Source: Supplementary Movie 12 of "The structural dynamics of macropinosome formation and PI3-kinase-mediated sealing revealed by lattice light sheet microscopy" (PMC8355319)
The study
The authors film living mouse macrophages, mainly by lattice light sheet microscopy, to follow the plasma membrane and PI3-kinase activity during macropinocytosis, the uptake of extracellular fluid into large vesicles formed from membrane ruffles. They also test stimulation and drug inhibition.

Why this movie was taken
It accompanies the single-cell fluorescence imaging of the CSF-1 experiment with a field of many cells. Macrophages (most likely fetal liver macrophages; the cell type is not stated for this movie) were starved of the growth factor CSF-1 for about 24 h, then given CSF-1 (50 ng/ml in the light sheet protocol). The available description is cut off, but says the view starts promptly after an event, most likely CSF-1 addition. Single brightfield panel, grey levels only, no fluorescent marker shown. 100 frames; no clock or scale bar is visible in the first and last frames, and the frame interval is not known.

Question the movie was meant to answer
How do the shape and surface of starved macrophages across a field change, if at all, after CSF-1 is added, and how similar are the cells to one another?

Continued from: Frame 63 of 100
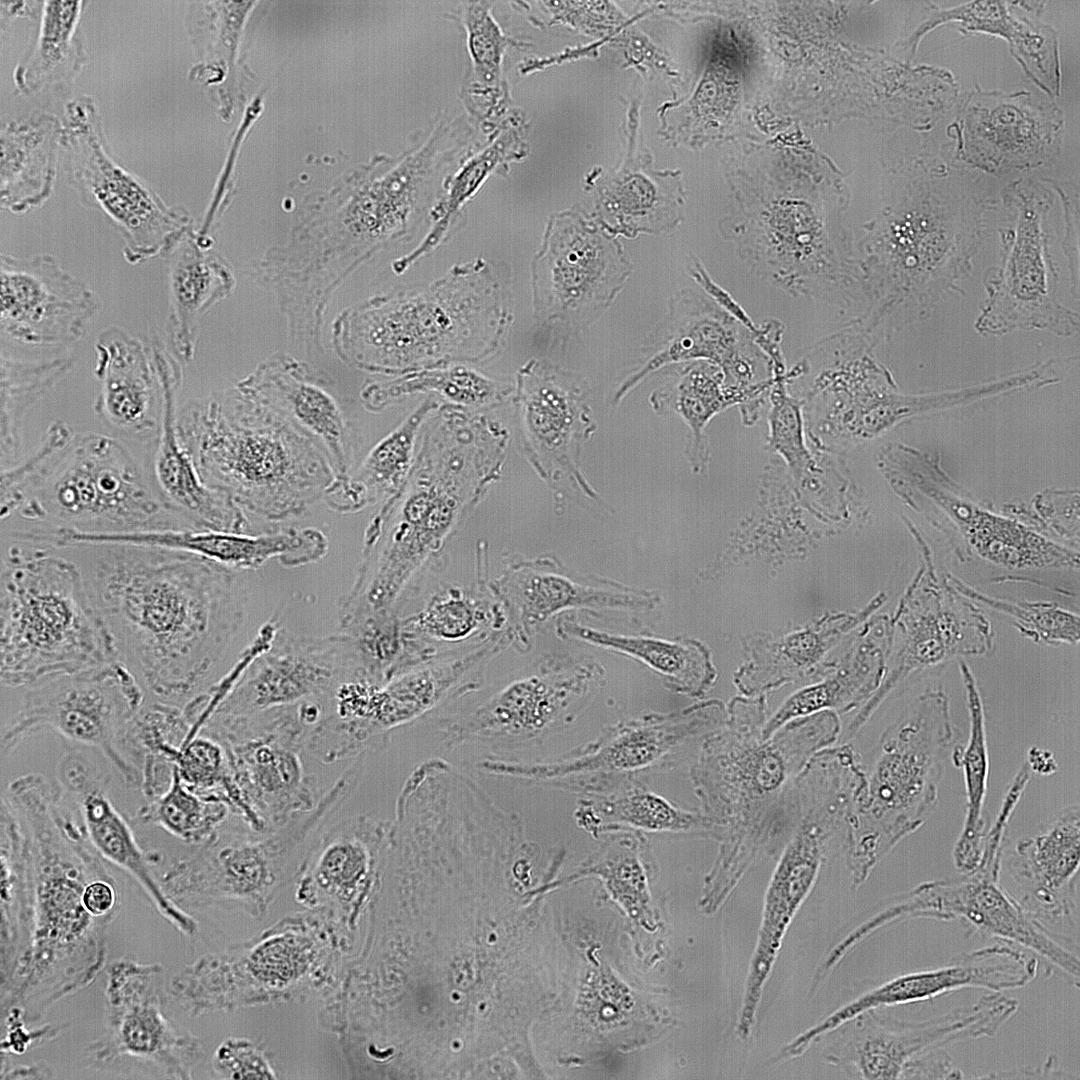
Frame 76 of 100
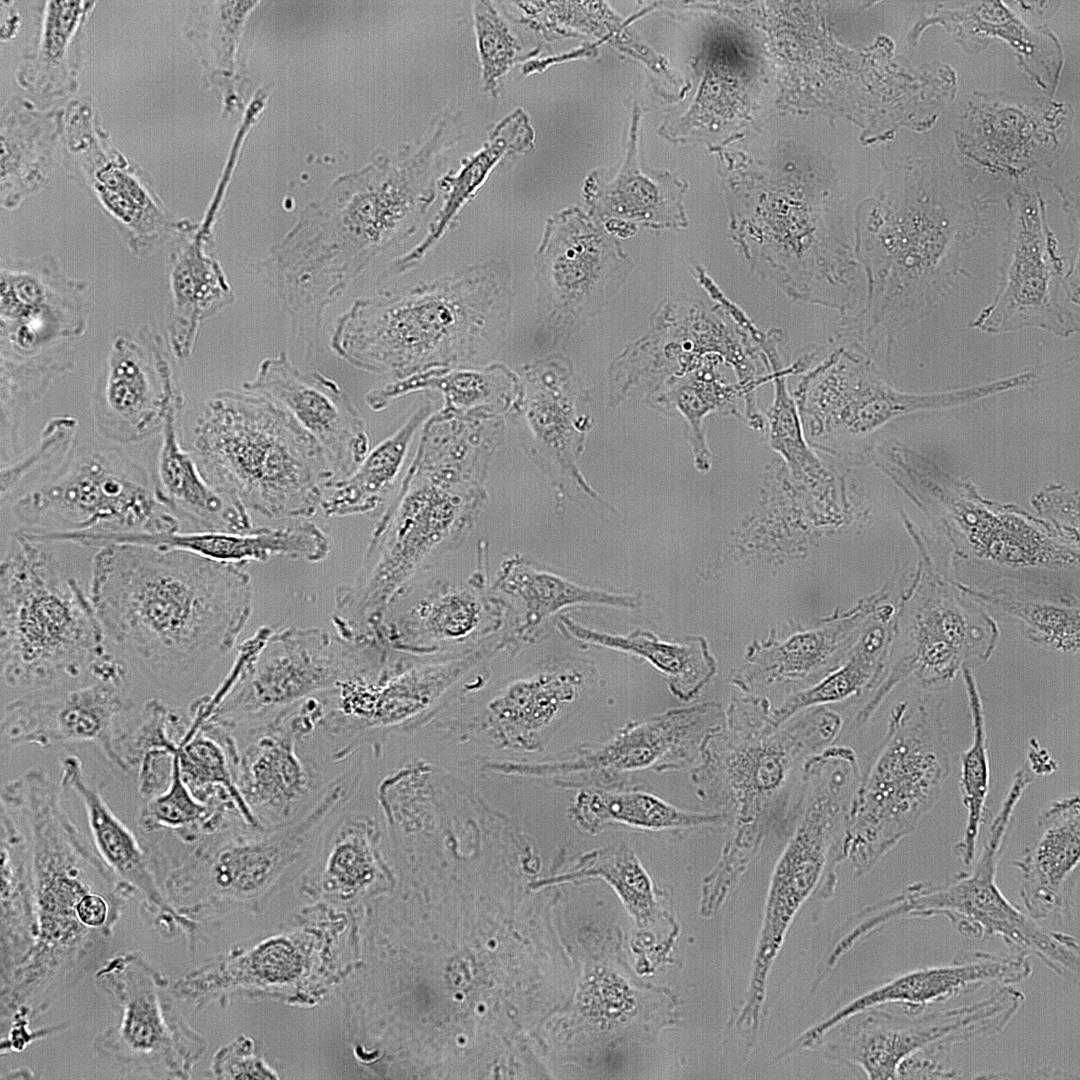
The macrophages keep feeding and clearing out of step, and individual cells now do both at once. In the lower-left spindle cell, the front that had just closed its ruffle pushes out a narrow process while the large vacuole beside the nucleus shrinks over about ten frames, and folds flare briefly near the opposite tail. Gradual loss in place fits water efflux and membrane recycling better than bursting. The vesicle-filled left cell's large vacuole also shrinks as new folds rise at its other side.

The flat cell beneath the long bipolar cell spreads into a broad, angular lamella with a finely folded rim and few large vesicles. This probably reflects Rac-driven branched actin spreading the edge without building large cups, so protrusion and macropinocytosis may be separable outputs. Such flat cells are therefore not simply unresponsive.

In the central cluster, a cell's folded, spindly edge opens into a lamella holding clear, round vesicles, probably new macropinosomes, although sealing is again unresolved.

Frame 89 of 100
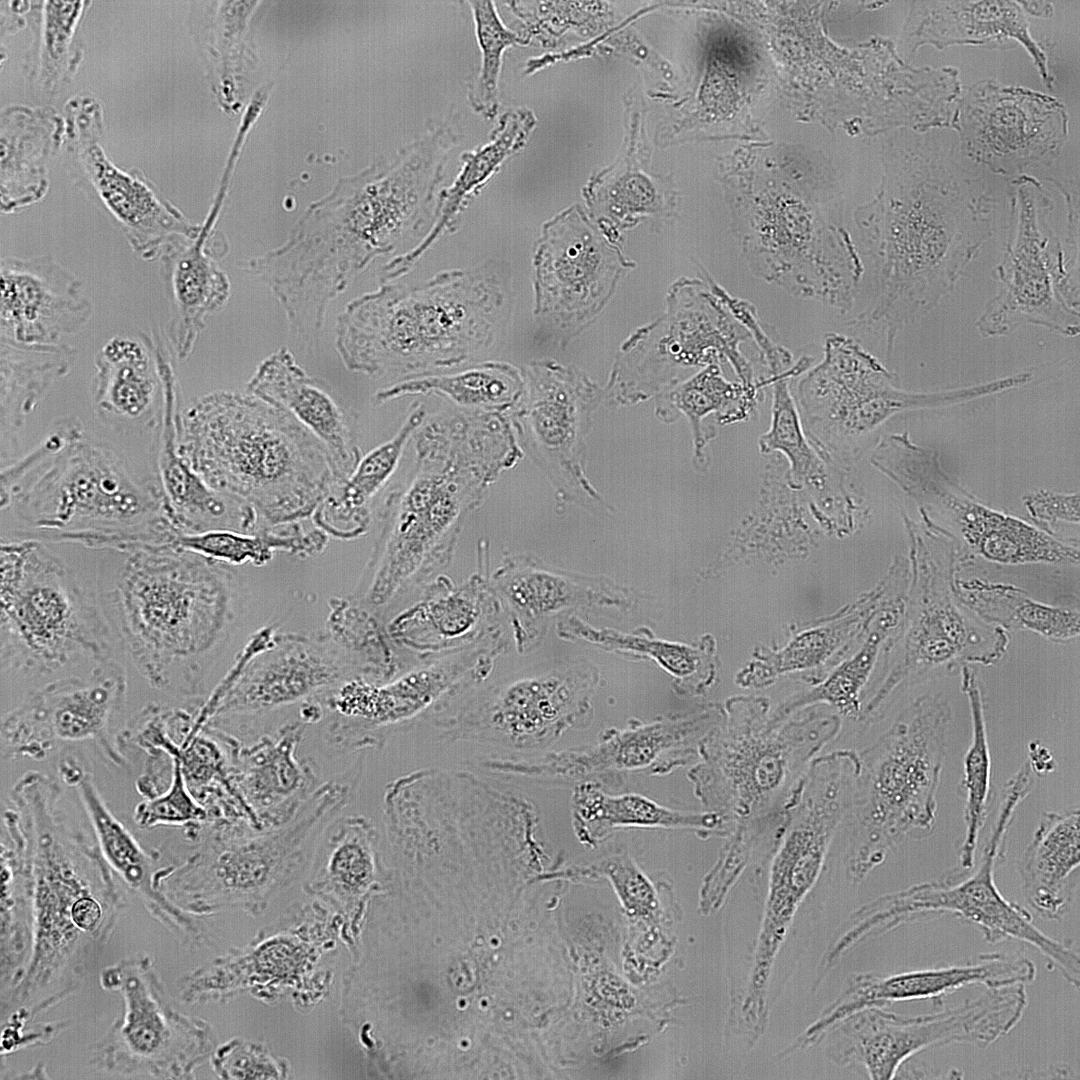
The macrophages keep feeding asynchronously, and the flat cell beneath the long bipolar cell now shows that spreading is reversible too. Its angular lamella withdraws step by step to a smaller, rounder outline with a fringed rim. No large vacuoles appear, so little of this membrane seems to enter as big macropinosomes. Fading Rac-driven protrusion with myosin contraction or loss of adhesion is probable.

Uptake continues elsewhere. In the lower-left spindle cell, a fold on the tail side coils into a spiral at frames 84 to 85, tightens, and by frame 88 a round vacuole sits in its place and is drawn up against the nucleus, while the opposite tip raises a loop. This repeats the ruffle-to-vacuole order at the other end of the same cell. The vesicle-filled left cell refills with clear vesicles. The short bipolar cell near the centre carries a large vacuole at one end, which shrinks as a curved fan opens there, and its tailed neighbour curls a fold at its broad end that is replaced by a round vacuole. One end can thus hold cargo while rebuilding its edge, probably because Rac and PI3-kinase reactivate locally, without waiting for clearance.

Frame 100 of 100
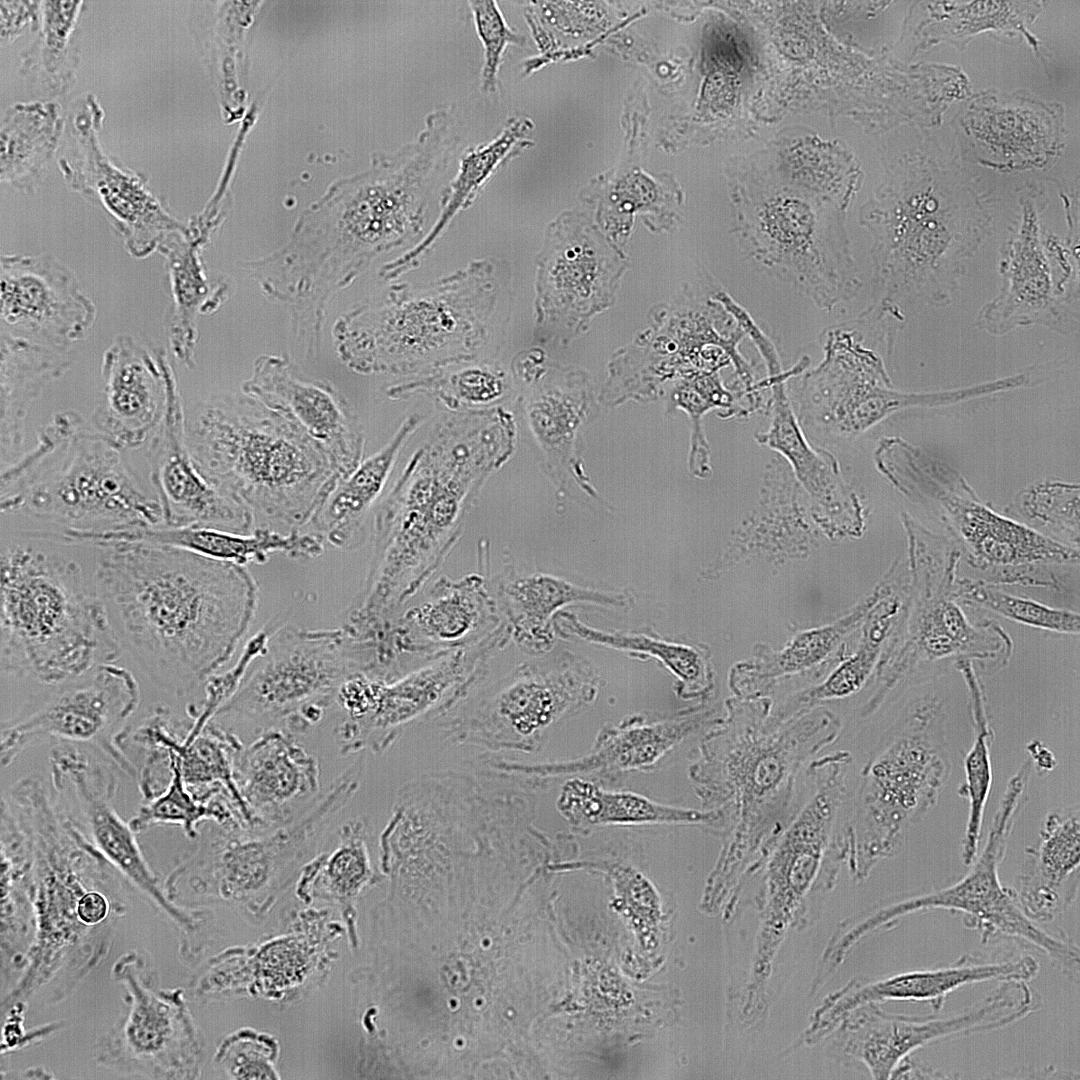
The macrophages are still ruffling and taking up fluid when the movie ends, in small local bursts far from the field-wide ruffling at the start. CSF-1 may be sustaining this, but starved cells in the companion movie ruffle locally without it, so it could equally be a return to basal activity. The flat cell beneath the long bipolar cell, which had withdrawn to a fringed outline, spreads again into a broad, smoother-edged lamella, still without large vacuoles. Its earlier retraction was therefore a pause, not exhaustion or lasting detachment; renewed Rac-driven actin assembly and adhesion are probable.

Uptake and membrane rebuilding also persist. A clear vesicle appears beside the dark, branched cell's processes and stays for several frames, the behaviour of a macropinosome rather than a passing fold. The tailed cell next to it opens its lower end into a folded fan, and the tapering-tailed central cell finishes with a looped ruffle whose fate is unseen.

Across the field, the cells shared an early shift from closing rings to vacuoles, then diverged in timing and output. Without pre-stimulus frames of this field, the movie alone cannot prove that CSF-1 caused it.

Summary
These macrophages take up fluid by raising actin-driven ruffles, closing some into macropinosomes, then shrinking these while the surface rebuilds. From other work, CSF-1 receptor signalling through PI3-kinase and Rac drives ruffling, and ion and water efflux with membrane recycling shrinks the vesicles (PMC9203271); none of these molecules is visible here. Times are frame numbers, because the interval is unknown; ring closure in the companion light-sheet movie suggests, as a guess, some 20 to 40 seconds per frame.

At frame 1 most cells already carried strong, winding ruffles. By frame 7 many had become rings that contracted inward, and by frame 15 these were collapsing into tangles and vesicle clusters. Large round vacuoles stood out by frame 24, in places growing by fusion (clearest at frames 25 to 27), and shrank at a similar pace in separated cells, to about half their width by frame 48. Ruffling resumed from about frame 30, and from frame 50 to 100 cells built and cleared out of step, in smaller, local bursts that never regained the early, field-wide ruffling; large clear vacuoles became rare after about frame 70. Some cells also became narrower or more polarised, while most nuclei moved little. Ruffle loops could be followed into vacuoles in single cells (17 to 21, 59 to 63, 84 to 88), but sealing itself was never resolved, so macropinosome identity is inferred.

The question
Partly answered. The cells change together early: widespread ruffles close as rings (frames 1–15), leave large vacuoles (by 24), and these shrink together (24–48). This shared order fits a common trigger, most likely CSF-1. It matches the companion movie, where a starved cell with only small local ruffles builds a cell-wide ring after CSF-1 and contracts it into a tangle. The cells are similar in sequence but not in timing, ruffle strength, vacuole size or shape; some flat cells form few large vacuoles, and one upper-right cell gathers a fresh vacuole cluster at frames 28–46 while others are clearing. After that, activity is asynchronous (50–100) and could be continued CSF-1 response or basal ruffling, since starved cells also ruffle without CSF-1. The movie cannot show onset or prove cause, because ruffling is already under way at frame 1 and this field has no unstimulated period.

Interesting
1. The flat cell beneath the long bipolar cell spreads (frame 76), retracts (89) and spreads again (100) without large vacuoles. Spreading may be separable from cup formation, perhaps through weak local PI3-kinase activity. I am confident of the shape changes, not the cause. Imaging a PIP3 reporter with fluorescent dextran would test it and reveal small macropinosomes.

2. The short bipolar cell near the centre carries a large vacuole at one end (about frame 80), then opens a curved fan there (by 88) as the vacuole shrinks. Clearance may not block renewed ruffling, or recycled membrane may feed it. Moderate confidence, from one cell. Photoactivating membrane on the vacuole would show whether it reaches the fan; blocking shrinkage would test dependence.

3. A broad, flat cell toward the lower right draws its ruffles to its two tips, becomes a spindle by frame 24 with vacuoles that fuse at each tip, then regains a folded lamella at one tip by frame 63. Swallowing the lamella's membrane may itself narrow the cell, or CSF-1 may shift it to polarity. The sequence is clear, the cause a guess. Shape tracking with membrane dye, with and without CSF-1, plus myosin inhibition, would test it.

